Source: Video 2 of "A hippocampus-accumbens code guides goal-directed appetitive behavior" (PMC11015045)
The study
The authors examine what dorsal hippocampal neurons projecting to the nucleus accumbens (NAc) encode. Food-restricted, head-fixed mice run on a self-propelled 360 cm textured belt and lick a spout in an unmarked 30 cm zone for milk.

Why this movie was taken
It is an example of dual-colour two-photon imaging combined with behaviour tracking in a Thy1-GCaMP6s mouse given retrograde Cre virus in NAc and Cre-dependent mCherry virus in dorsal hippocampus. Top: infrared views of face (left) and body (right). Bottom left: denoised GCaMP6s calcium activity (green) over a time-averaged, therefore static, mCherry image (red; putative NAc-projecting neurons). Bottom right: denoised GCaMP6s traces of mCherry-positive (red/orange) and mCherry-negative (green/teal) neurons; axis in seconds relative to the white line at 0. Small numbers on the camera views are probably frame counters. Playback speed and scale bar are not available.

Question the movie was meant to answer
How does calcium activity in mCherry-positive and mCherry-negative neurons vary over time, alongside the mouse's face and body movements?

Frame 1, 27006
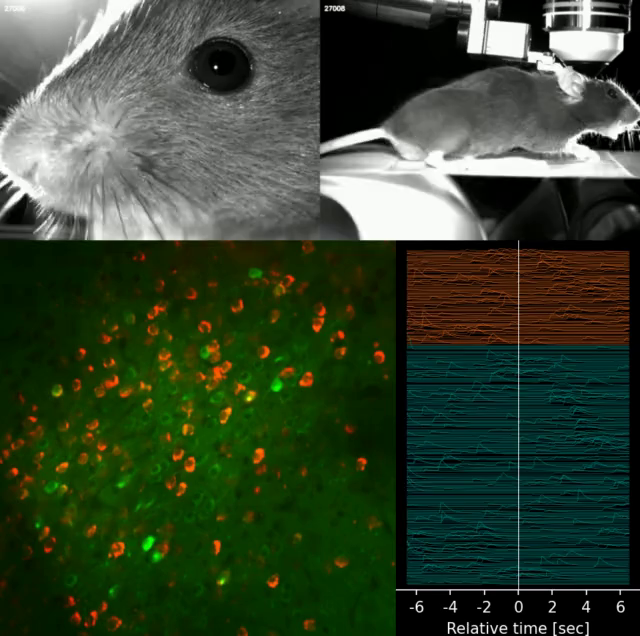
Pyramidal neurons of the dorsal hippocampus fire sparsely, and many are known from other work to be tuned to place, speed or reward. Each neuron's output depends partly on where its axon goes. Here Cre carried back from the nucleus accumbens has switched on mCherry in scattered cell bodies, marking putative accumbens-projecting neurons intermingled with unlabelled neighbours. The accumbens helps link motivation to action, so the experiment asks whether this output channel carries different information from its neighbours as a hungry mouse runs and licks for milk. GCaMP6s brightens when spikes let calcium in and fades over a second or so, so it reports recent firing, especially bursts; mCherry marks identity only.

At this moment the network is sparsely active. A handful of mostly mCherry-negative somata have high calcium, while a few mCherry-positive cells show overlapping GCaMP6s signal and most show little. The traces agree: few neurons in either group are elevated at time zero, with staggered transients on both sides and a looser cluster about 2 to 5 s ahead in both populations. The mouse is open-eyed and stretched along the belt, forepaw forward and hind foot back, which fits a stride, but one frame cannot establish running or licking.

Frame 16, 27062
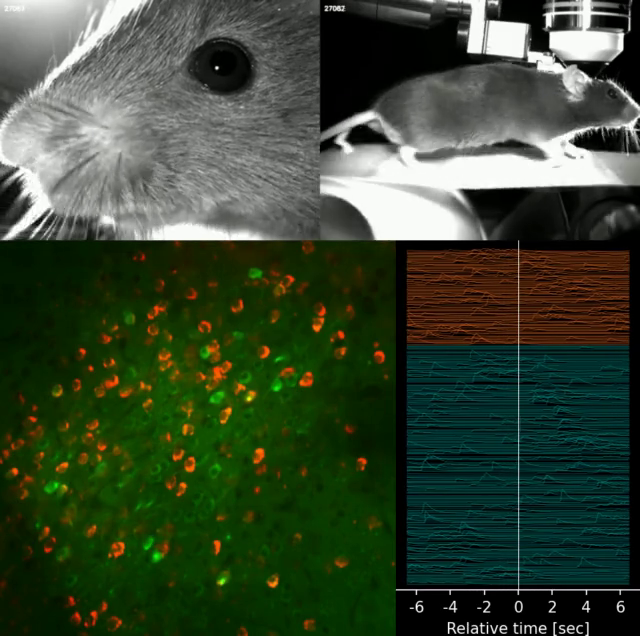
The mouse is now clearly running, and the set of active hippocampal neurons turns over as it moves. Its fore and hind limbs cycle repeatedly through contact, push-off and swing, which settles the earlier uncertainty about a stride; no tongue protrusion is evident. The traces have slid by about 1 s, so this is a brief stretch of locomotion.

In that second, the brightest mCherry-negative soma, low in the field, lost more than half of its calcium signal, as expected when firing stops and GCaMP6s decays; two dimmer ones faded almost to baseline. Other mostly unlabelled cells brightened. One near the centre peaked within a third of a second and was already fading, while its neighbour higher up climbed steadily. Among putative accumbens-projecting cells, one with strong overlap remains active and most stay quiet.

Such staggered turnover fits place cells handing over as the belt moves, but speed or elapsed-time tuning could look similar, and position is not shown. The looser cluster in both populations now lies roughly 1 to 4 s ahead.

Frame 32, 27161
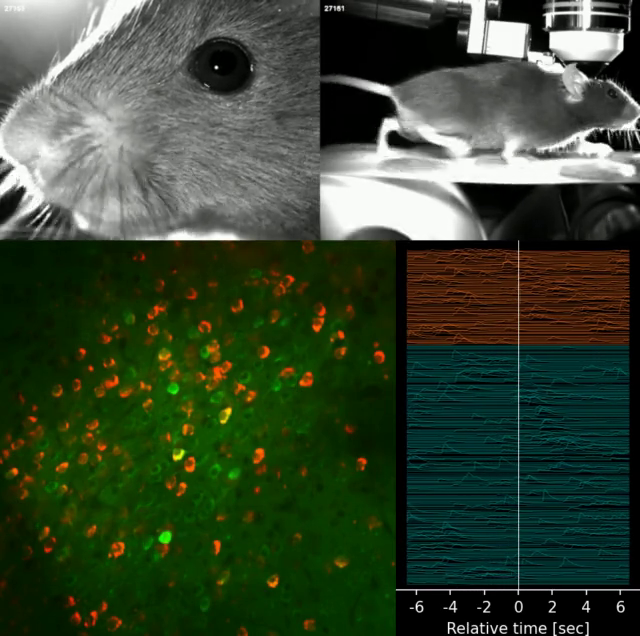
Putative accumbens-projecting neurons now join the changing active set while the mouse keeps running. Two mCherry-positive somata near the centre of the field, only weakly active before, gained GCaMP6s signal late in this roughly one-second interval. Another, near the lower edge, brightened and had largely faded by its end. Among mCherry-negative cells, one central soma switched on early, peaked within half a second and had lost about half its signal by the end; another lower in the field followed and was still at its peak. Most of the previously brightest cells, including strongly overlapping mCherry-positive ones, decayed.

These onsets are staggered and mix the two identities, which argues against a single synchronous burst and fits cells with offset firing fields, though time, speed or stride-related input could still contribute. The limbs pass through further steps, and the tail rises from trailing low to roughly horizontal or higher, probably helping balance. The eye stays open and no tongue protrusion is clear, so licking cannot be linked to this recruitment. The looser cluster of transients has moved closer, about 0.5 to 3 s ahead.

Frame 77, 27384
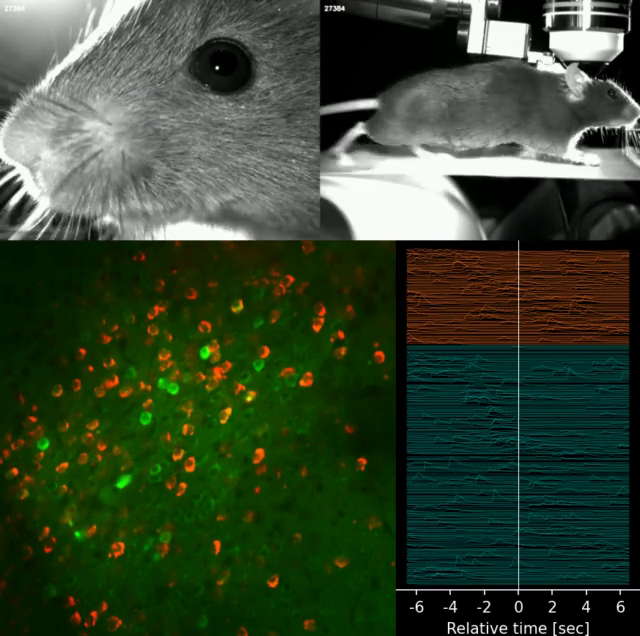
Both hippocampal populations replace much of their active set as the mouse runs into a different stretch of belt, as place fields would predict. The two central mCherry-positive somata recruited last time stay bright briefly, then fade, as does the bright mCherry-negative cell lower down. An upper-field soma that probably carries mCherry then holds strong calcium for about half a second. As the upright strips arrive, many cells switch on within about half a second of each other: one unlabelled soma in the upper field peaks midway and dims, several to its left and an elongated one at lower left strengthen, and two farther left are bright only late. Among putative accumbens-projecting cells, one in the upper field brightens in the second half and keeps moderate calcium, so this output is still represented, though the brightest cells are now mostly unlabelled.

The traces slide by about 3 s, carrying the earlier loose cluster past zero as a spread of transients. Meanwhile the limbs keep stepping, the patterned belt gives way to a paler surface, and upright strips, probably tactile cues, pass the flank. Location, touch and elapsed time all change together, so one pass cannot separate them. No licking is evident.

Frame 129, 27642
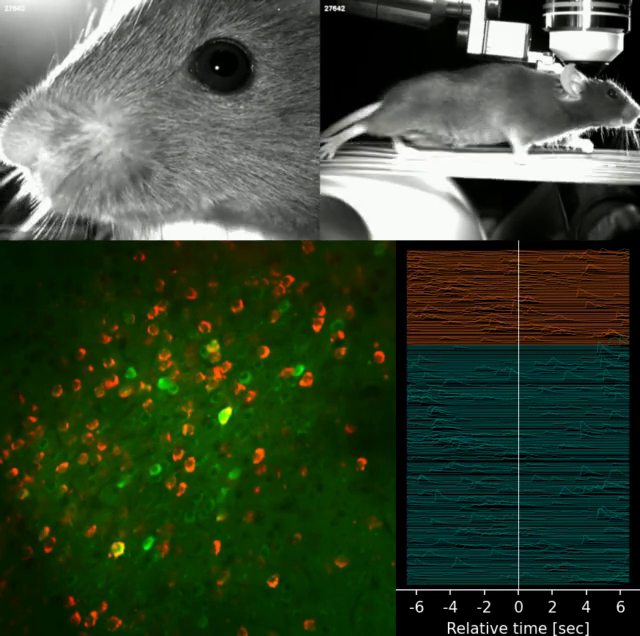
Both hippocampal populations keep handing activity to new cells as the mouse runs, but one putative accumbens-projecting neuron now dominates. This mCherry-positive soma, just right of the field's centre, gains calcium early, becomes the brightest cell by midway and stays bright for roughly the last 2 s. That outlasts a brief transient, so it probably keeps spiking, as in a broad firing field. GCaMP6s saturation or slow decay could add to the apparent duration.

Another mCherry-positive cell, lower left, brightens late, while the one active in the upper field falls back to little signal. Among mCherry-negative cells, the elongated lower-left soma fades early, one lower in the field comes on early and persists, and one in the right half joins midway. The accumbens output is therefore recruited cell by cell.

The hind limbs cycle from tucked under the body to full push-off, and a ridged belt texture arrives late. The dominant cell was already bright beforehand, so the ridges did not trigger it. No licking is evident.

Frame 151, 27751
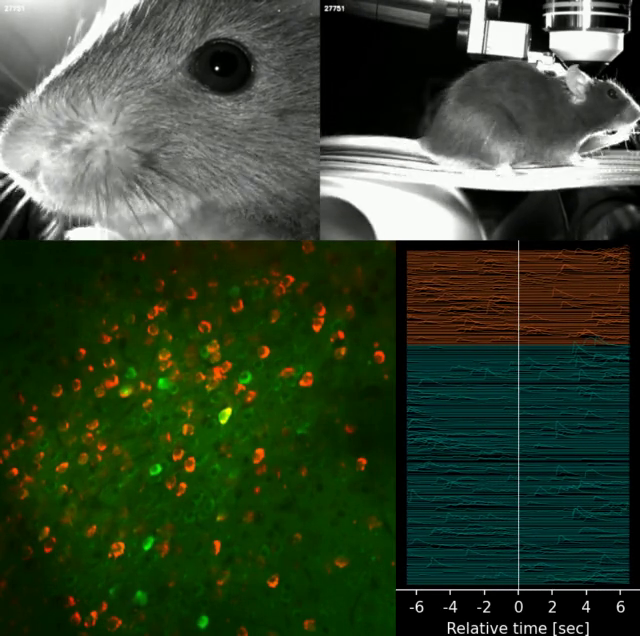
The mouse brakes and gathers itself after the run, while hippocampal activity keeps turning over. Over about 1.5 s a stretched stride gives way to shorter support, the belt comes nearly to a halt in the last 0.3 s, and the hindquarters tuck under a hunched body as the tail comes down onto the belt. A forepaw reaches out under the chin toward the spout and the whiskers angle downward, so the mouse is probably seeking milk; the paw hides the mouth, no tongue is clear, and a reward-zone stop remains a guess.

The dominant mCherry-positive soma stays bright throughout, so its signal does not simply track fast running, although slow GCaMP6s decay could carry it past the slowdown. The lower-left putative accumbens-projecting cell fades from the start, losing half its signal while the mouse still runs, and another, left of centre, brightens late. Among mCherry-negative cells, one in the upper right fades, one above the dominant cell switches on, and two near the lower edge are bright by the end. These late recruits may be coding a new position, slowing or expected reward, which arrive together here.

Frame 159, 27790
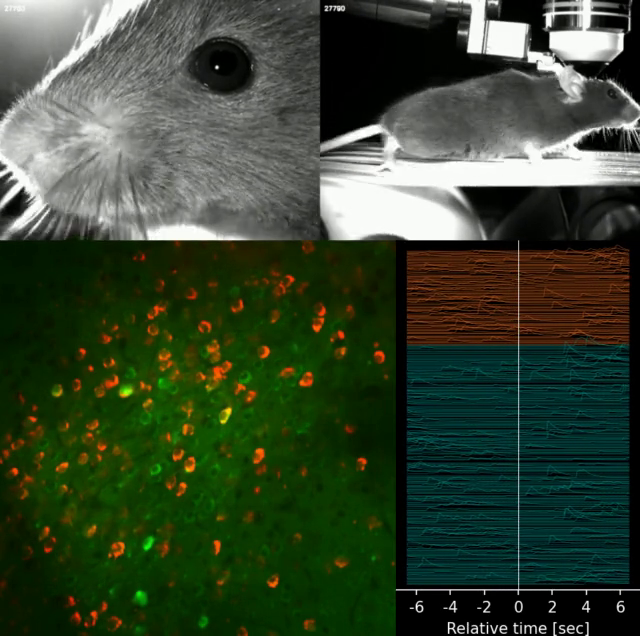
The mouse ends its brief crouch and pushes off again, so the slowdown was a short hesitation at the spout or a gathering between strides rather than a sustained reward-zone stop, as I had wondered. It stays hunched at first with a forepaw drawn up to the mouth, then the planted hind foot sweeps back, the trunk lengthens and the tail lifts off the belt. The whiskers fan out as it moves off, probably sampling ahead. The paw covers the mouth during the crouch, so a lick there could be hidden.

Over roughly half a second, the accumbens-projecting signal passes to other cells. The dominant mCherry-positive soma loses more than half of its calcium, while the one left of centre strengthens to become the brightest cell and another farther left comes on. Several mCherry-negative cells fade, including the one above the dominant cell and one of the two near the lower edge; the other brightens. Fading this quick suggests their firing had already dropped, with calcium lagging behind. Because cells change in opposite directions as movement resumes, a shared speed signal alone cannot explain the turnover; position or behavioural-state tuning remains possible.

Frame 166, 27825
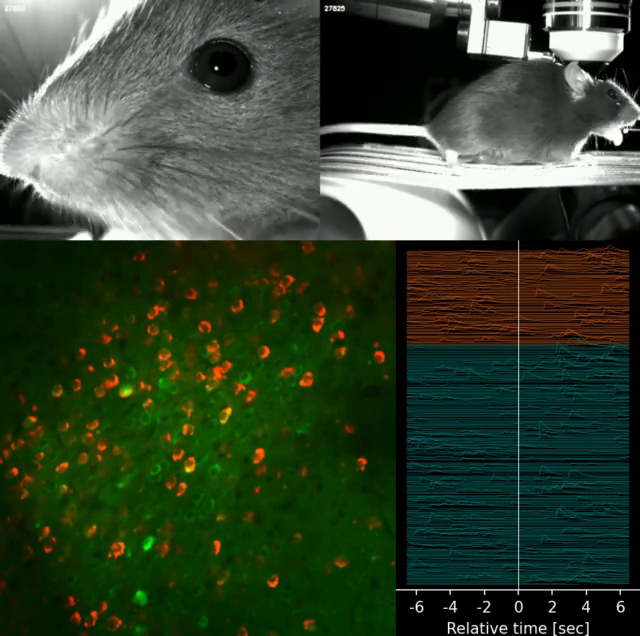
The mouse takes one more stride, brakes into a hunched posture and begins to lick, while activity in both hippocampal populations ebbs. Over about half a second the trailing hind foot swings forward and lands, the back arches, and the tail levels out behind the body. In the last few moments the tongue comes down below the jaw, retracts and comes out again, next to what looks like the spout, with the forepaws on the belt and the whiskers swept back. Licking therefore starts as the mouse is still coming to rest; whether milk is delivered is not shown.

Among putative accumbens-projecting cells, the long-dominant soma keeps losing calcium, the far-left cell that had just come on fades, and the one left of centre dims but stays bright; one near the centre gains a modest signal. Several mCherry-negative cells also dim, although the two brightest low in the field persist. No strong new recruit appears, so the drop probably reflects cells leaving their firing fields or reduced locomotor drive, with GCaMP6s lag blurring when firing stopped. These first licks thus evoke no broad burst. The traces show further transients about 1.5 to 4 s ahead, so this lull is temporary.

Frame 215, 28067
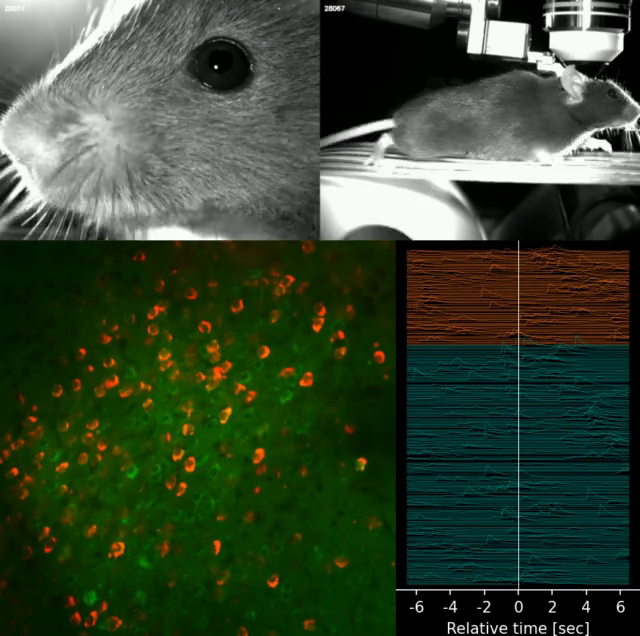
The mouse makes a sustained stop and licks repeatedly, and a group of putative accumbens-projecting neurons is recruited almost together while it stays put. For most of the roughly 3 s interval its hind foot and the belt texture barely move and its back stays arched. The tongue appears below the jaw again and again over the first 2.4 s or so, with a pause of about a third of a second midway; it then stays in for about half a second before the mouse moves off.

At first a few mostly unlabelled cells are active, one after another, followed by an upper-field mCherry-positive soma. Then, as licking resumes after the pause, two mCherry-positive somata in the upper field, one lower left, one near the centre and, more weakly, the long-dominant soma all brighten within about a quarter of a second. Once licking ends, unlabelled cells low in the field come on in turn.

Since position hardly changes, place-to-place handover cannot explain this. Licking, milk or reward could drive the joint recruitment, as could sharp-wave-ripple reactivation, known from other work during immobility, which calcium alone cannot identify. The later, staggered cells could mark elapsed time or readiness to leave.

The mouse then stretches out and pushes off with its whiskers fanned, as a different mCherry-positive cell near the right edge of the field gains calcium.

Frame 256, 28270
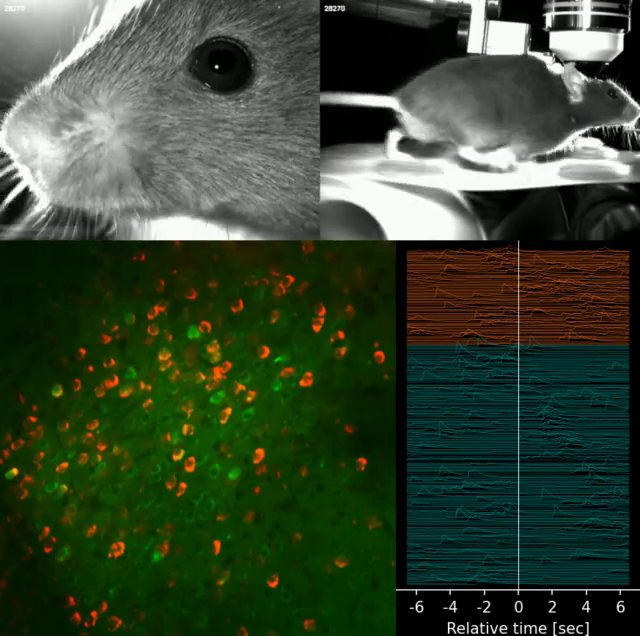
The mouse runs on after the stop, and one-cell-after-another turnover returns in both hippocampal populations. Over about 3 s its limbs cycle through steps while the belt passes from ridged to smooth to patchy, ending with the hindquarters gathered beneath an arched back.

The mCherry-positive cell near the right edge fades early, so it marked only the departure or the belt just beyond it. A mCherry-negative soma, lower left, flares and dims next, followed by several unlabelled cells right of centre and a mCherry-positive neighbour, most of which weaken by the end. One unlabelled soma in the upper field lasts longer, while two putative accumbens-projecting cells on the left brighten late and keep some signal.

Offset transients during continued running fit successive place fields better than a general movement signal, though elapsed time and touch still change with position. Reactivation during rest is a less likely explanation here than during the stop. No licking is evident.

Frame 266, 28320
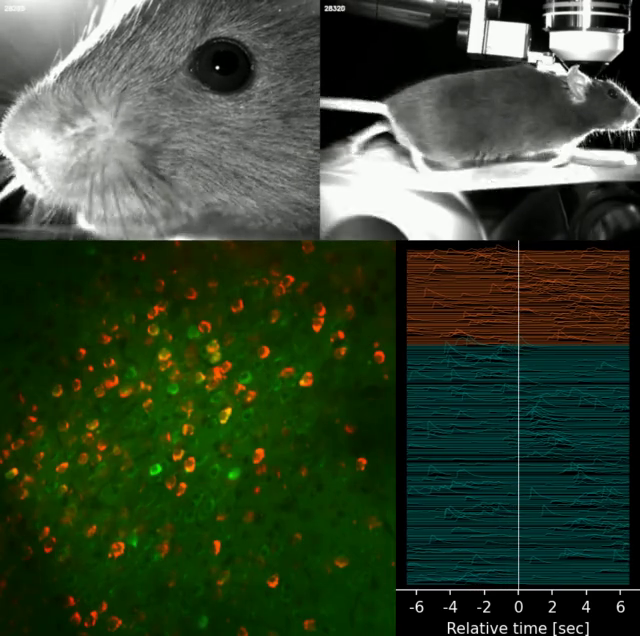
The mouse keeps running over the patchy belt, and both hippocampal populations exchange cells within about 0.7 s. The hindquarters repeatedly tuck and extend, with the tail lifting at push-off, so the gathered posture was one phase of a bounding stride rather than a slowdown. No licking is evident. The whole field, including space between cells, brightens for about 0.3 s early on, which is probably tissue movement or a change in background rather than firing.

Beyond that background rise, one putative accumbens-projecting cell near the centre of the field gains a modest calcium signal by mid-interval and keeps it, while one of the two on the left that had brightened late loses nearly all of its signal and the other about half. An unlabelled soma left of centre flares as the background settles and becomes the brightest cell. A second unlabelled soma, lower in the field, also strengthens, a third right of centre rises slightly and persists, and others in the upper and right parts of the field dim.

The new cells hold their signal through successive strides, although GCaMP6s is too slow to exclude stride-locked spiking. Simultaneous gains and losses argue against a uniform speed-driven increase and fit offset place fields, although individual cells may be speed-tuned. More mCherry-negative transients follow within about 0.5 to 3 s.

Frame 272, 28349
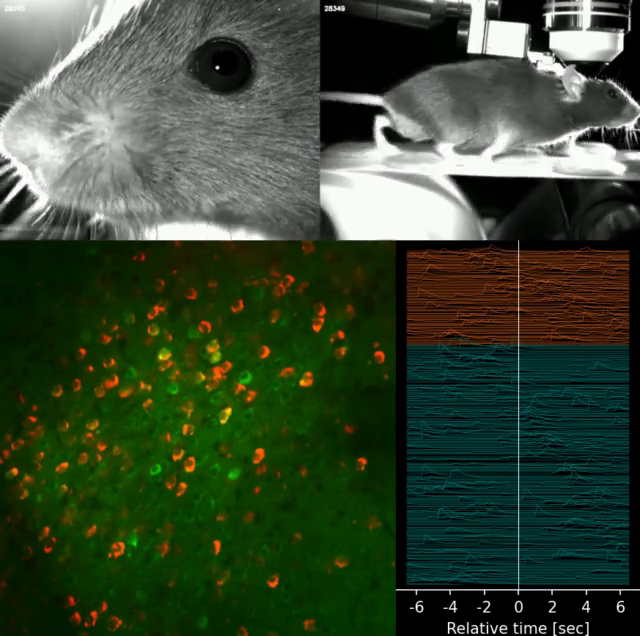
The mouse keeps running, and the hippocampal handover continues within about 0.4 s in both populations. Among mCherry-negative cells, the soma low in the field that had begun to rise is now the brightest or nearly so, and one in the upper field, right of centre, gains calcium. The unlabelled cell left of centre that had just flared has already lost half its signal, so its spiking was probably a short burst, as on crossing a narrow firing field. Another unlabelled cell right of centre weakens slightly.

In the putative accumbens-projecting group, two somata in the upper field strengthen, one on the left clearly and one nearer the middle, while a far-left cell fades and the one near the centre keeps a modest signal. GCaMP6s decay could prolong this last apparent stability. The upper middle cell and the unlabelled one right of centre were also active on the patchy belt about 14 s earlier, the first hint that this stretch is being crossed again.

The hind limbs pass through more push-offs and swings, with the hind feet closer together at the end. No stop or licking is evident, so the opposing changes again fit offset fields better than one shared speed signal. The nearby mCherry-negative cluster is now just reaching time zero.

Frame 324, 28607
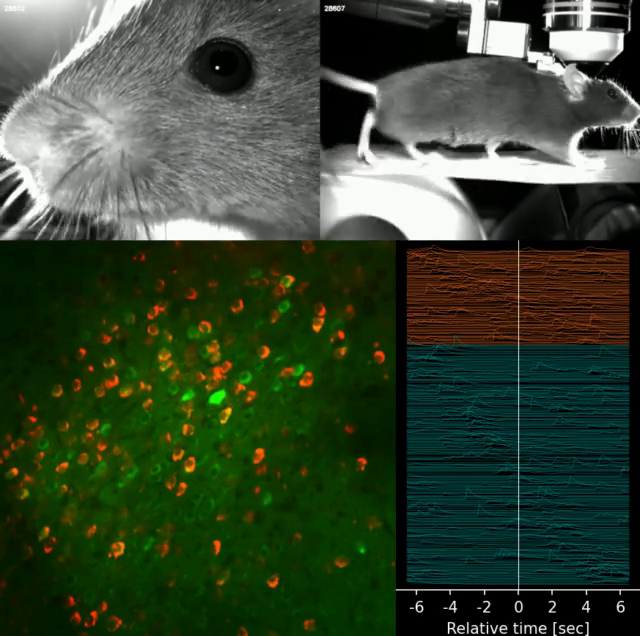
The mouse runs without a break past a set of upright cues, and many of the same neurons that fired there about 15 s earlier fire again. The patchy surface, then the strips, then the pale surface return in their earlier order, so this is almost certainly a second lap. Over about 3.4 s the limbs never stop cycling, at roughly five strides a second; the tail sometimes hangs beside the belt late on. No licking is evident.

During the cue passage, unlabelled somata in the upper field, near the centre, left of centre and at lower left flare and fade, joined by the same putative accumbens-projecting cell in the upper field as before. The central mCherry-positive soma dips, flares once more and weakens. Past the cues, an unlabelled soma near the centre becomes the brightest cell and stays so, with a briefer neighbour to its left; neither was prominent on the first pass. Another cell near the top comes on late.

That a whole set of cells returns with the same landmarks is much stronger support for place or cue coding than a single pass. In other cued treadmills, some CA1 cells fire at or just before landmarks [PMC5321734]. Touch and sight of the strips, and position, still cannot be separated here.

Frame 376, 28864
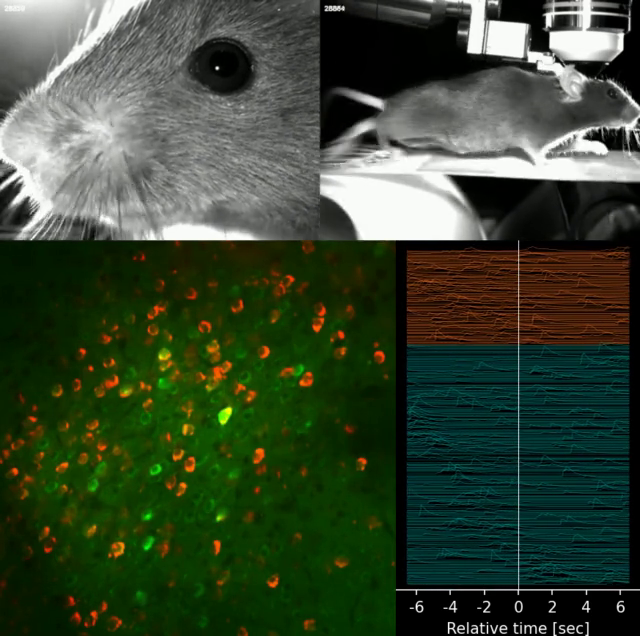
The mouse runs on without slowing, from smooth belt onto a ridged stretch like the one it met on the previous lap, and near the end the ridges give way to smooth belt. The tail hangs low at first and is held up later. No licking is evident.

Hippocampal activity changes along the way. Two mCherry-positive somata in the upper field, and a third near the centre, come on almost together beside the bright central unlabelled cell, then fade. Unlabelled cells, one right of centre in the upper field and one on the left, take over briefly. On the ridges, a putative accumbens-projecting soma just right of centre becomes the brightest cell and stays bright. Several mCherry-negative cells in the lower field join it; one left of centre peaks first and dims, while others farther down strengthen later.

The dominant soma is the one that dominated the earlier run, and several of its companions there, both unlabelled and mCherry-positive, are active again. This fits place fields revisited one lap later, about 15 s apart. The alignment is not exact: last time this soma lit up before the ridges, and now only after they appear, so its onset may also depend on speed, expectation or lap-to-lap variability. The next mCherry-negative cluster lies about 0.5 to 3 s ahead.

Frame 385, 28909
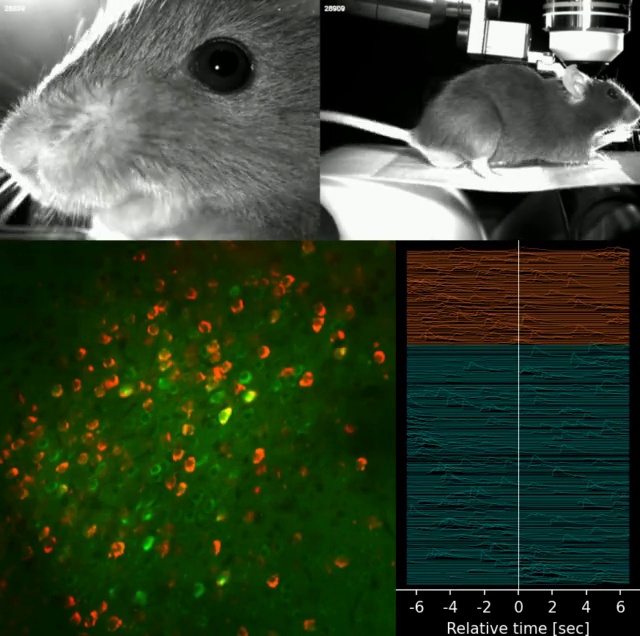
The mouse brakes again, gathering its hindquarters beneath an arched back over about 0.6 s. It has just left the ridged belt for a smooth stretch, whereas it stopped while still on the ridges last time. One foot stays planted behind the rump before a hind foot comes forward, and the forelimbs lift under the chin toward the spout at the end. This suggests reaching for milk, but the paw covers the mouth and no tongue is clear.

The dominant mCherry-positive soma loses over a third of its signal but stays bright, while a putative accumbens-projecting neighbour just above and right climbs to become the brightest cell. An unlabelled cell above it also gains calcium. The left-of-centre unlabelled cell that had peaked earlier fades further, one lower down persists, and another cell near the lower edge strengthens. Opposing changes again argue against a uniform response to slowing.

Long-lasting activity in this central soma, then braking with recruits above it and near the lower edge, resembles the sequence about 15 s earlier. With the belt landmarks also repeating, this suggests firing fields approaching the reward zone on a second lap, though slowing or reward expectation could produce the same pairing.

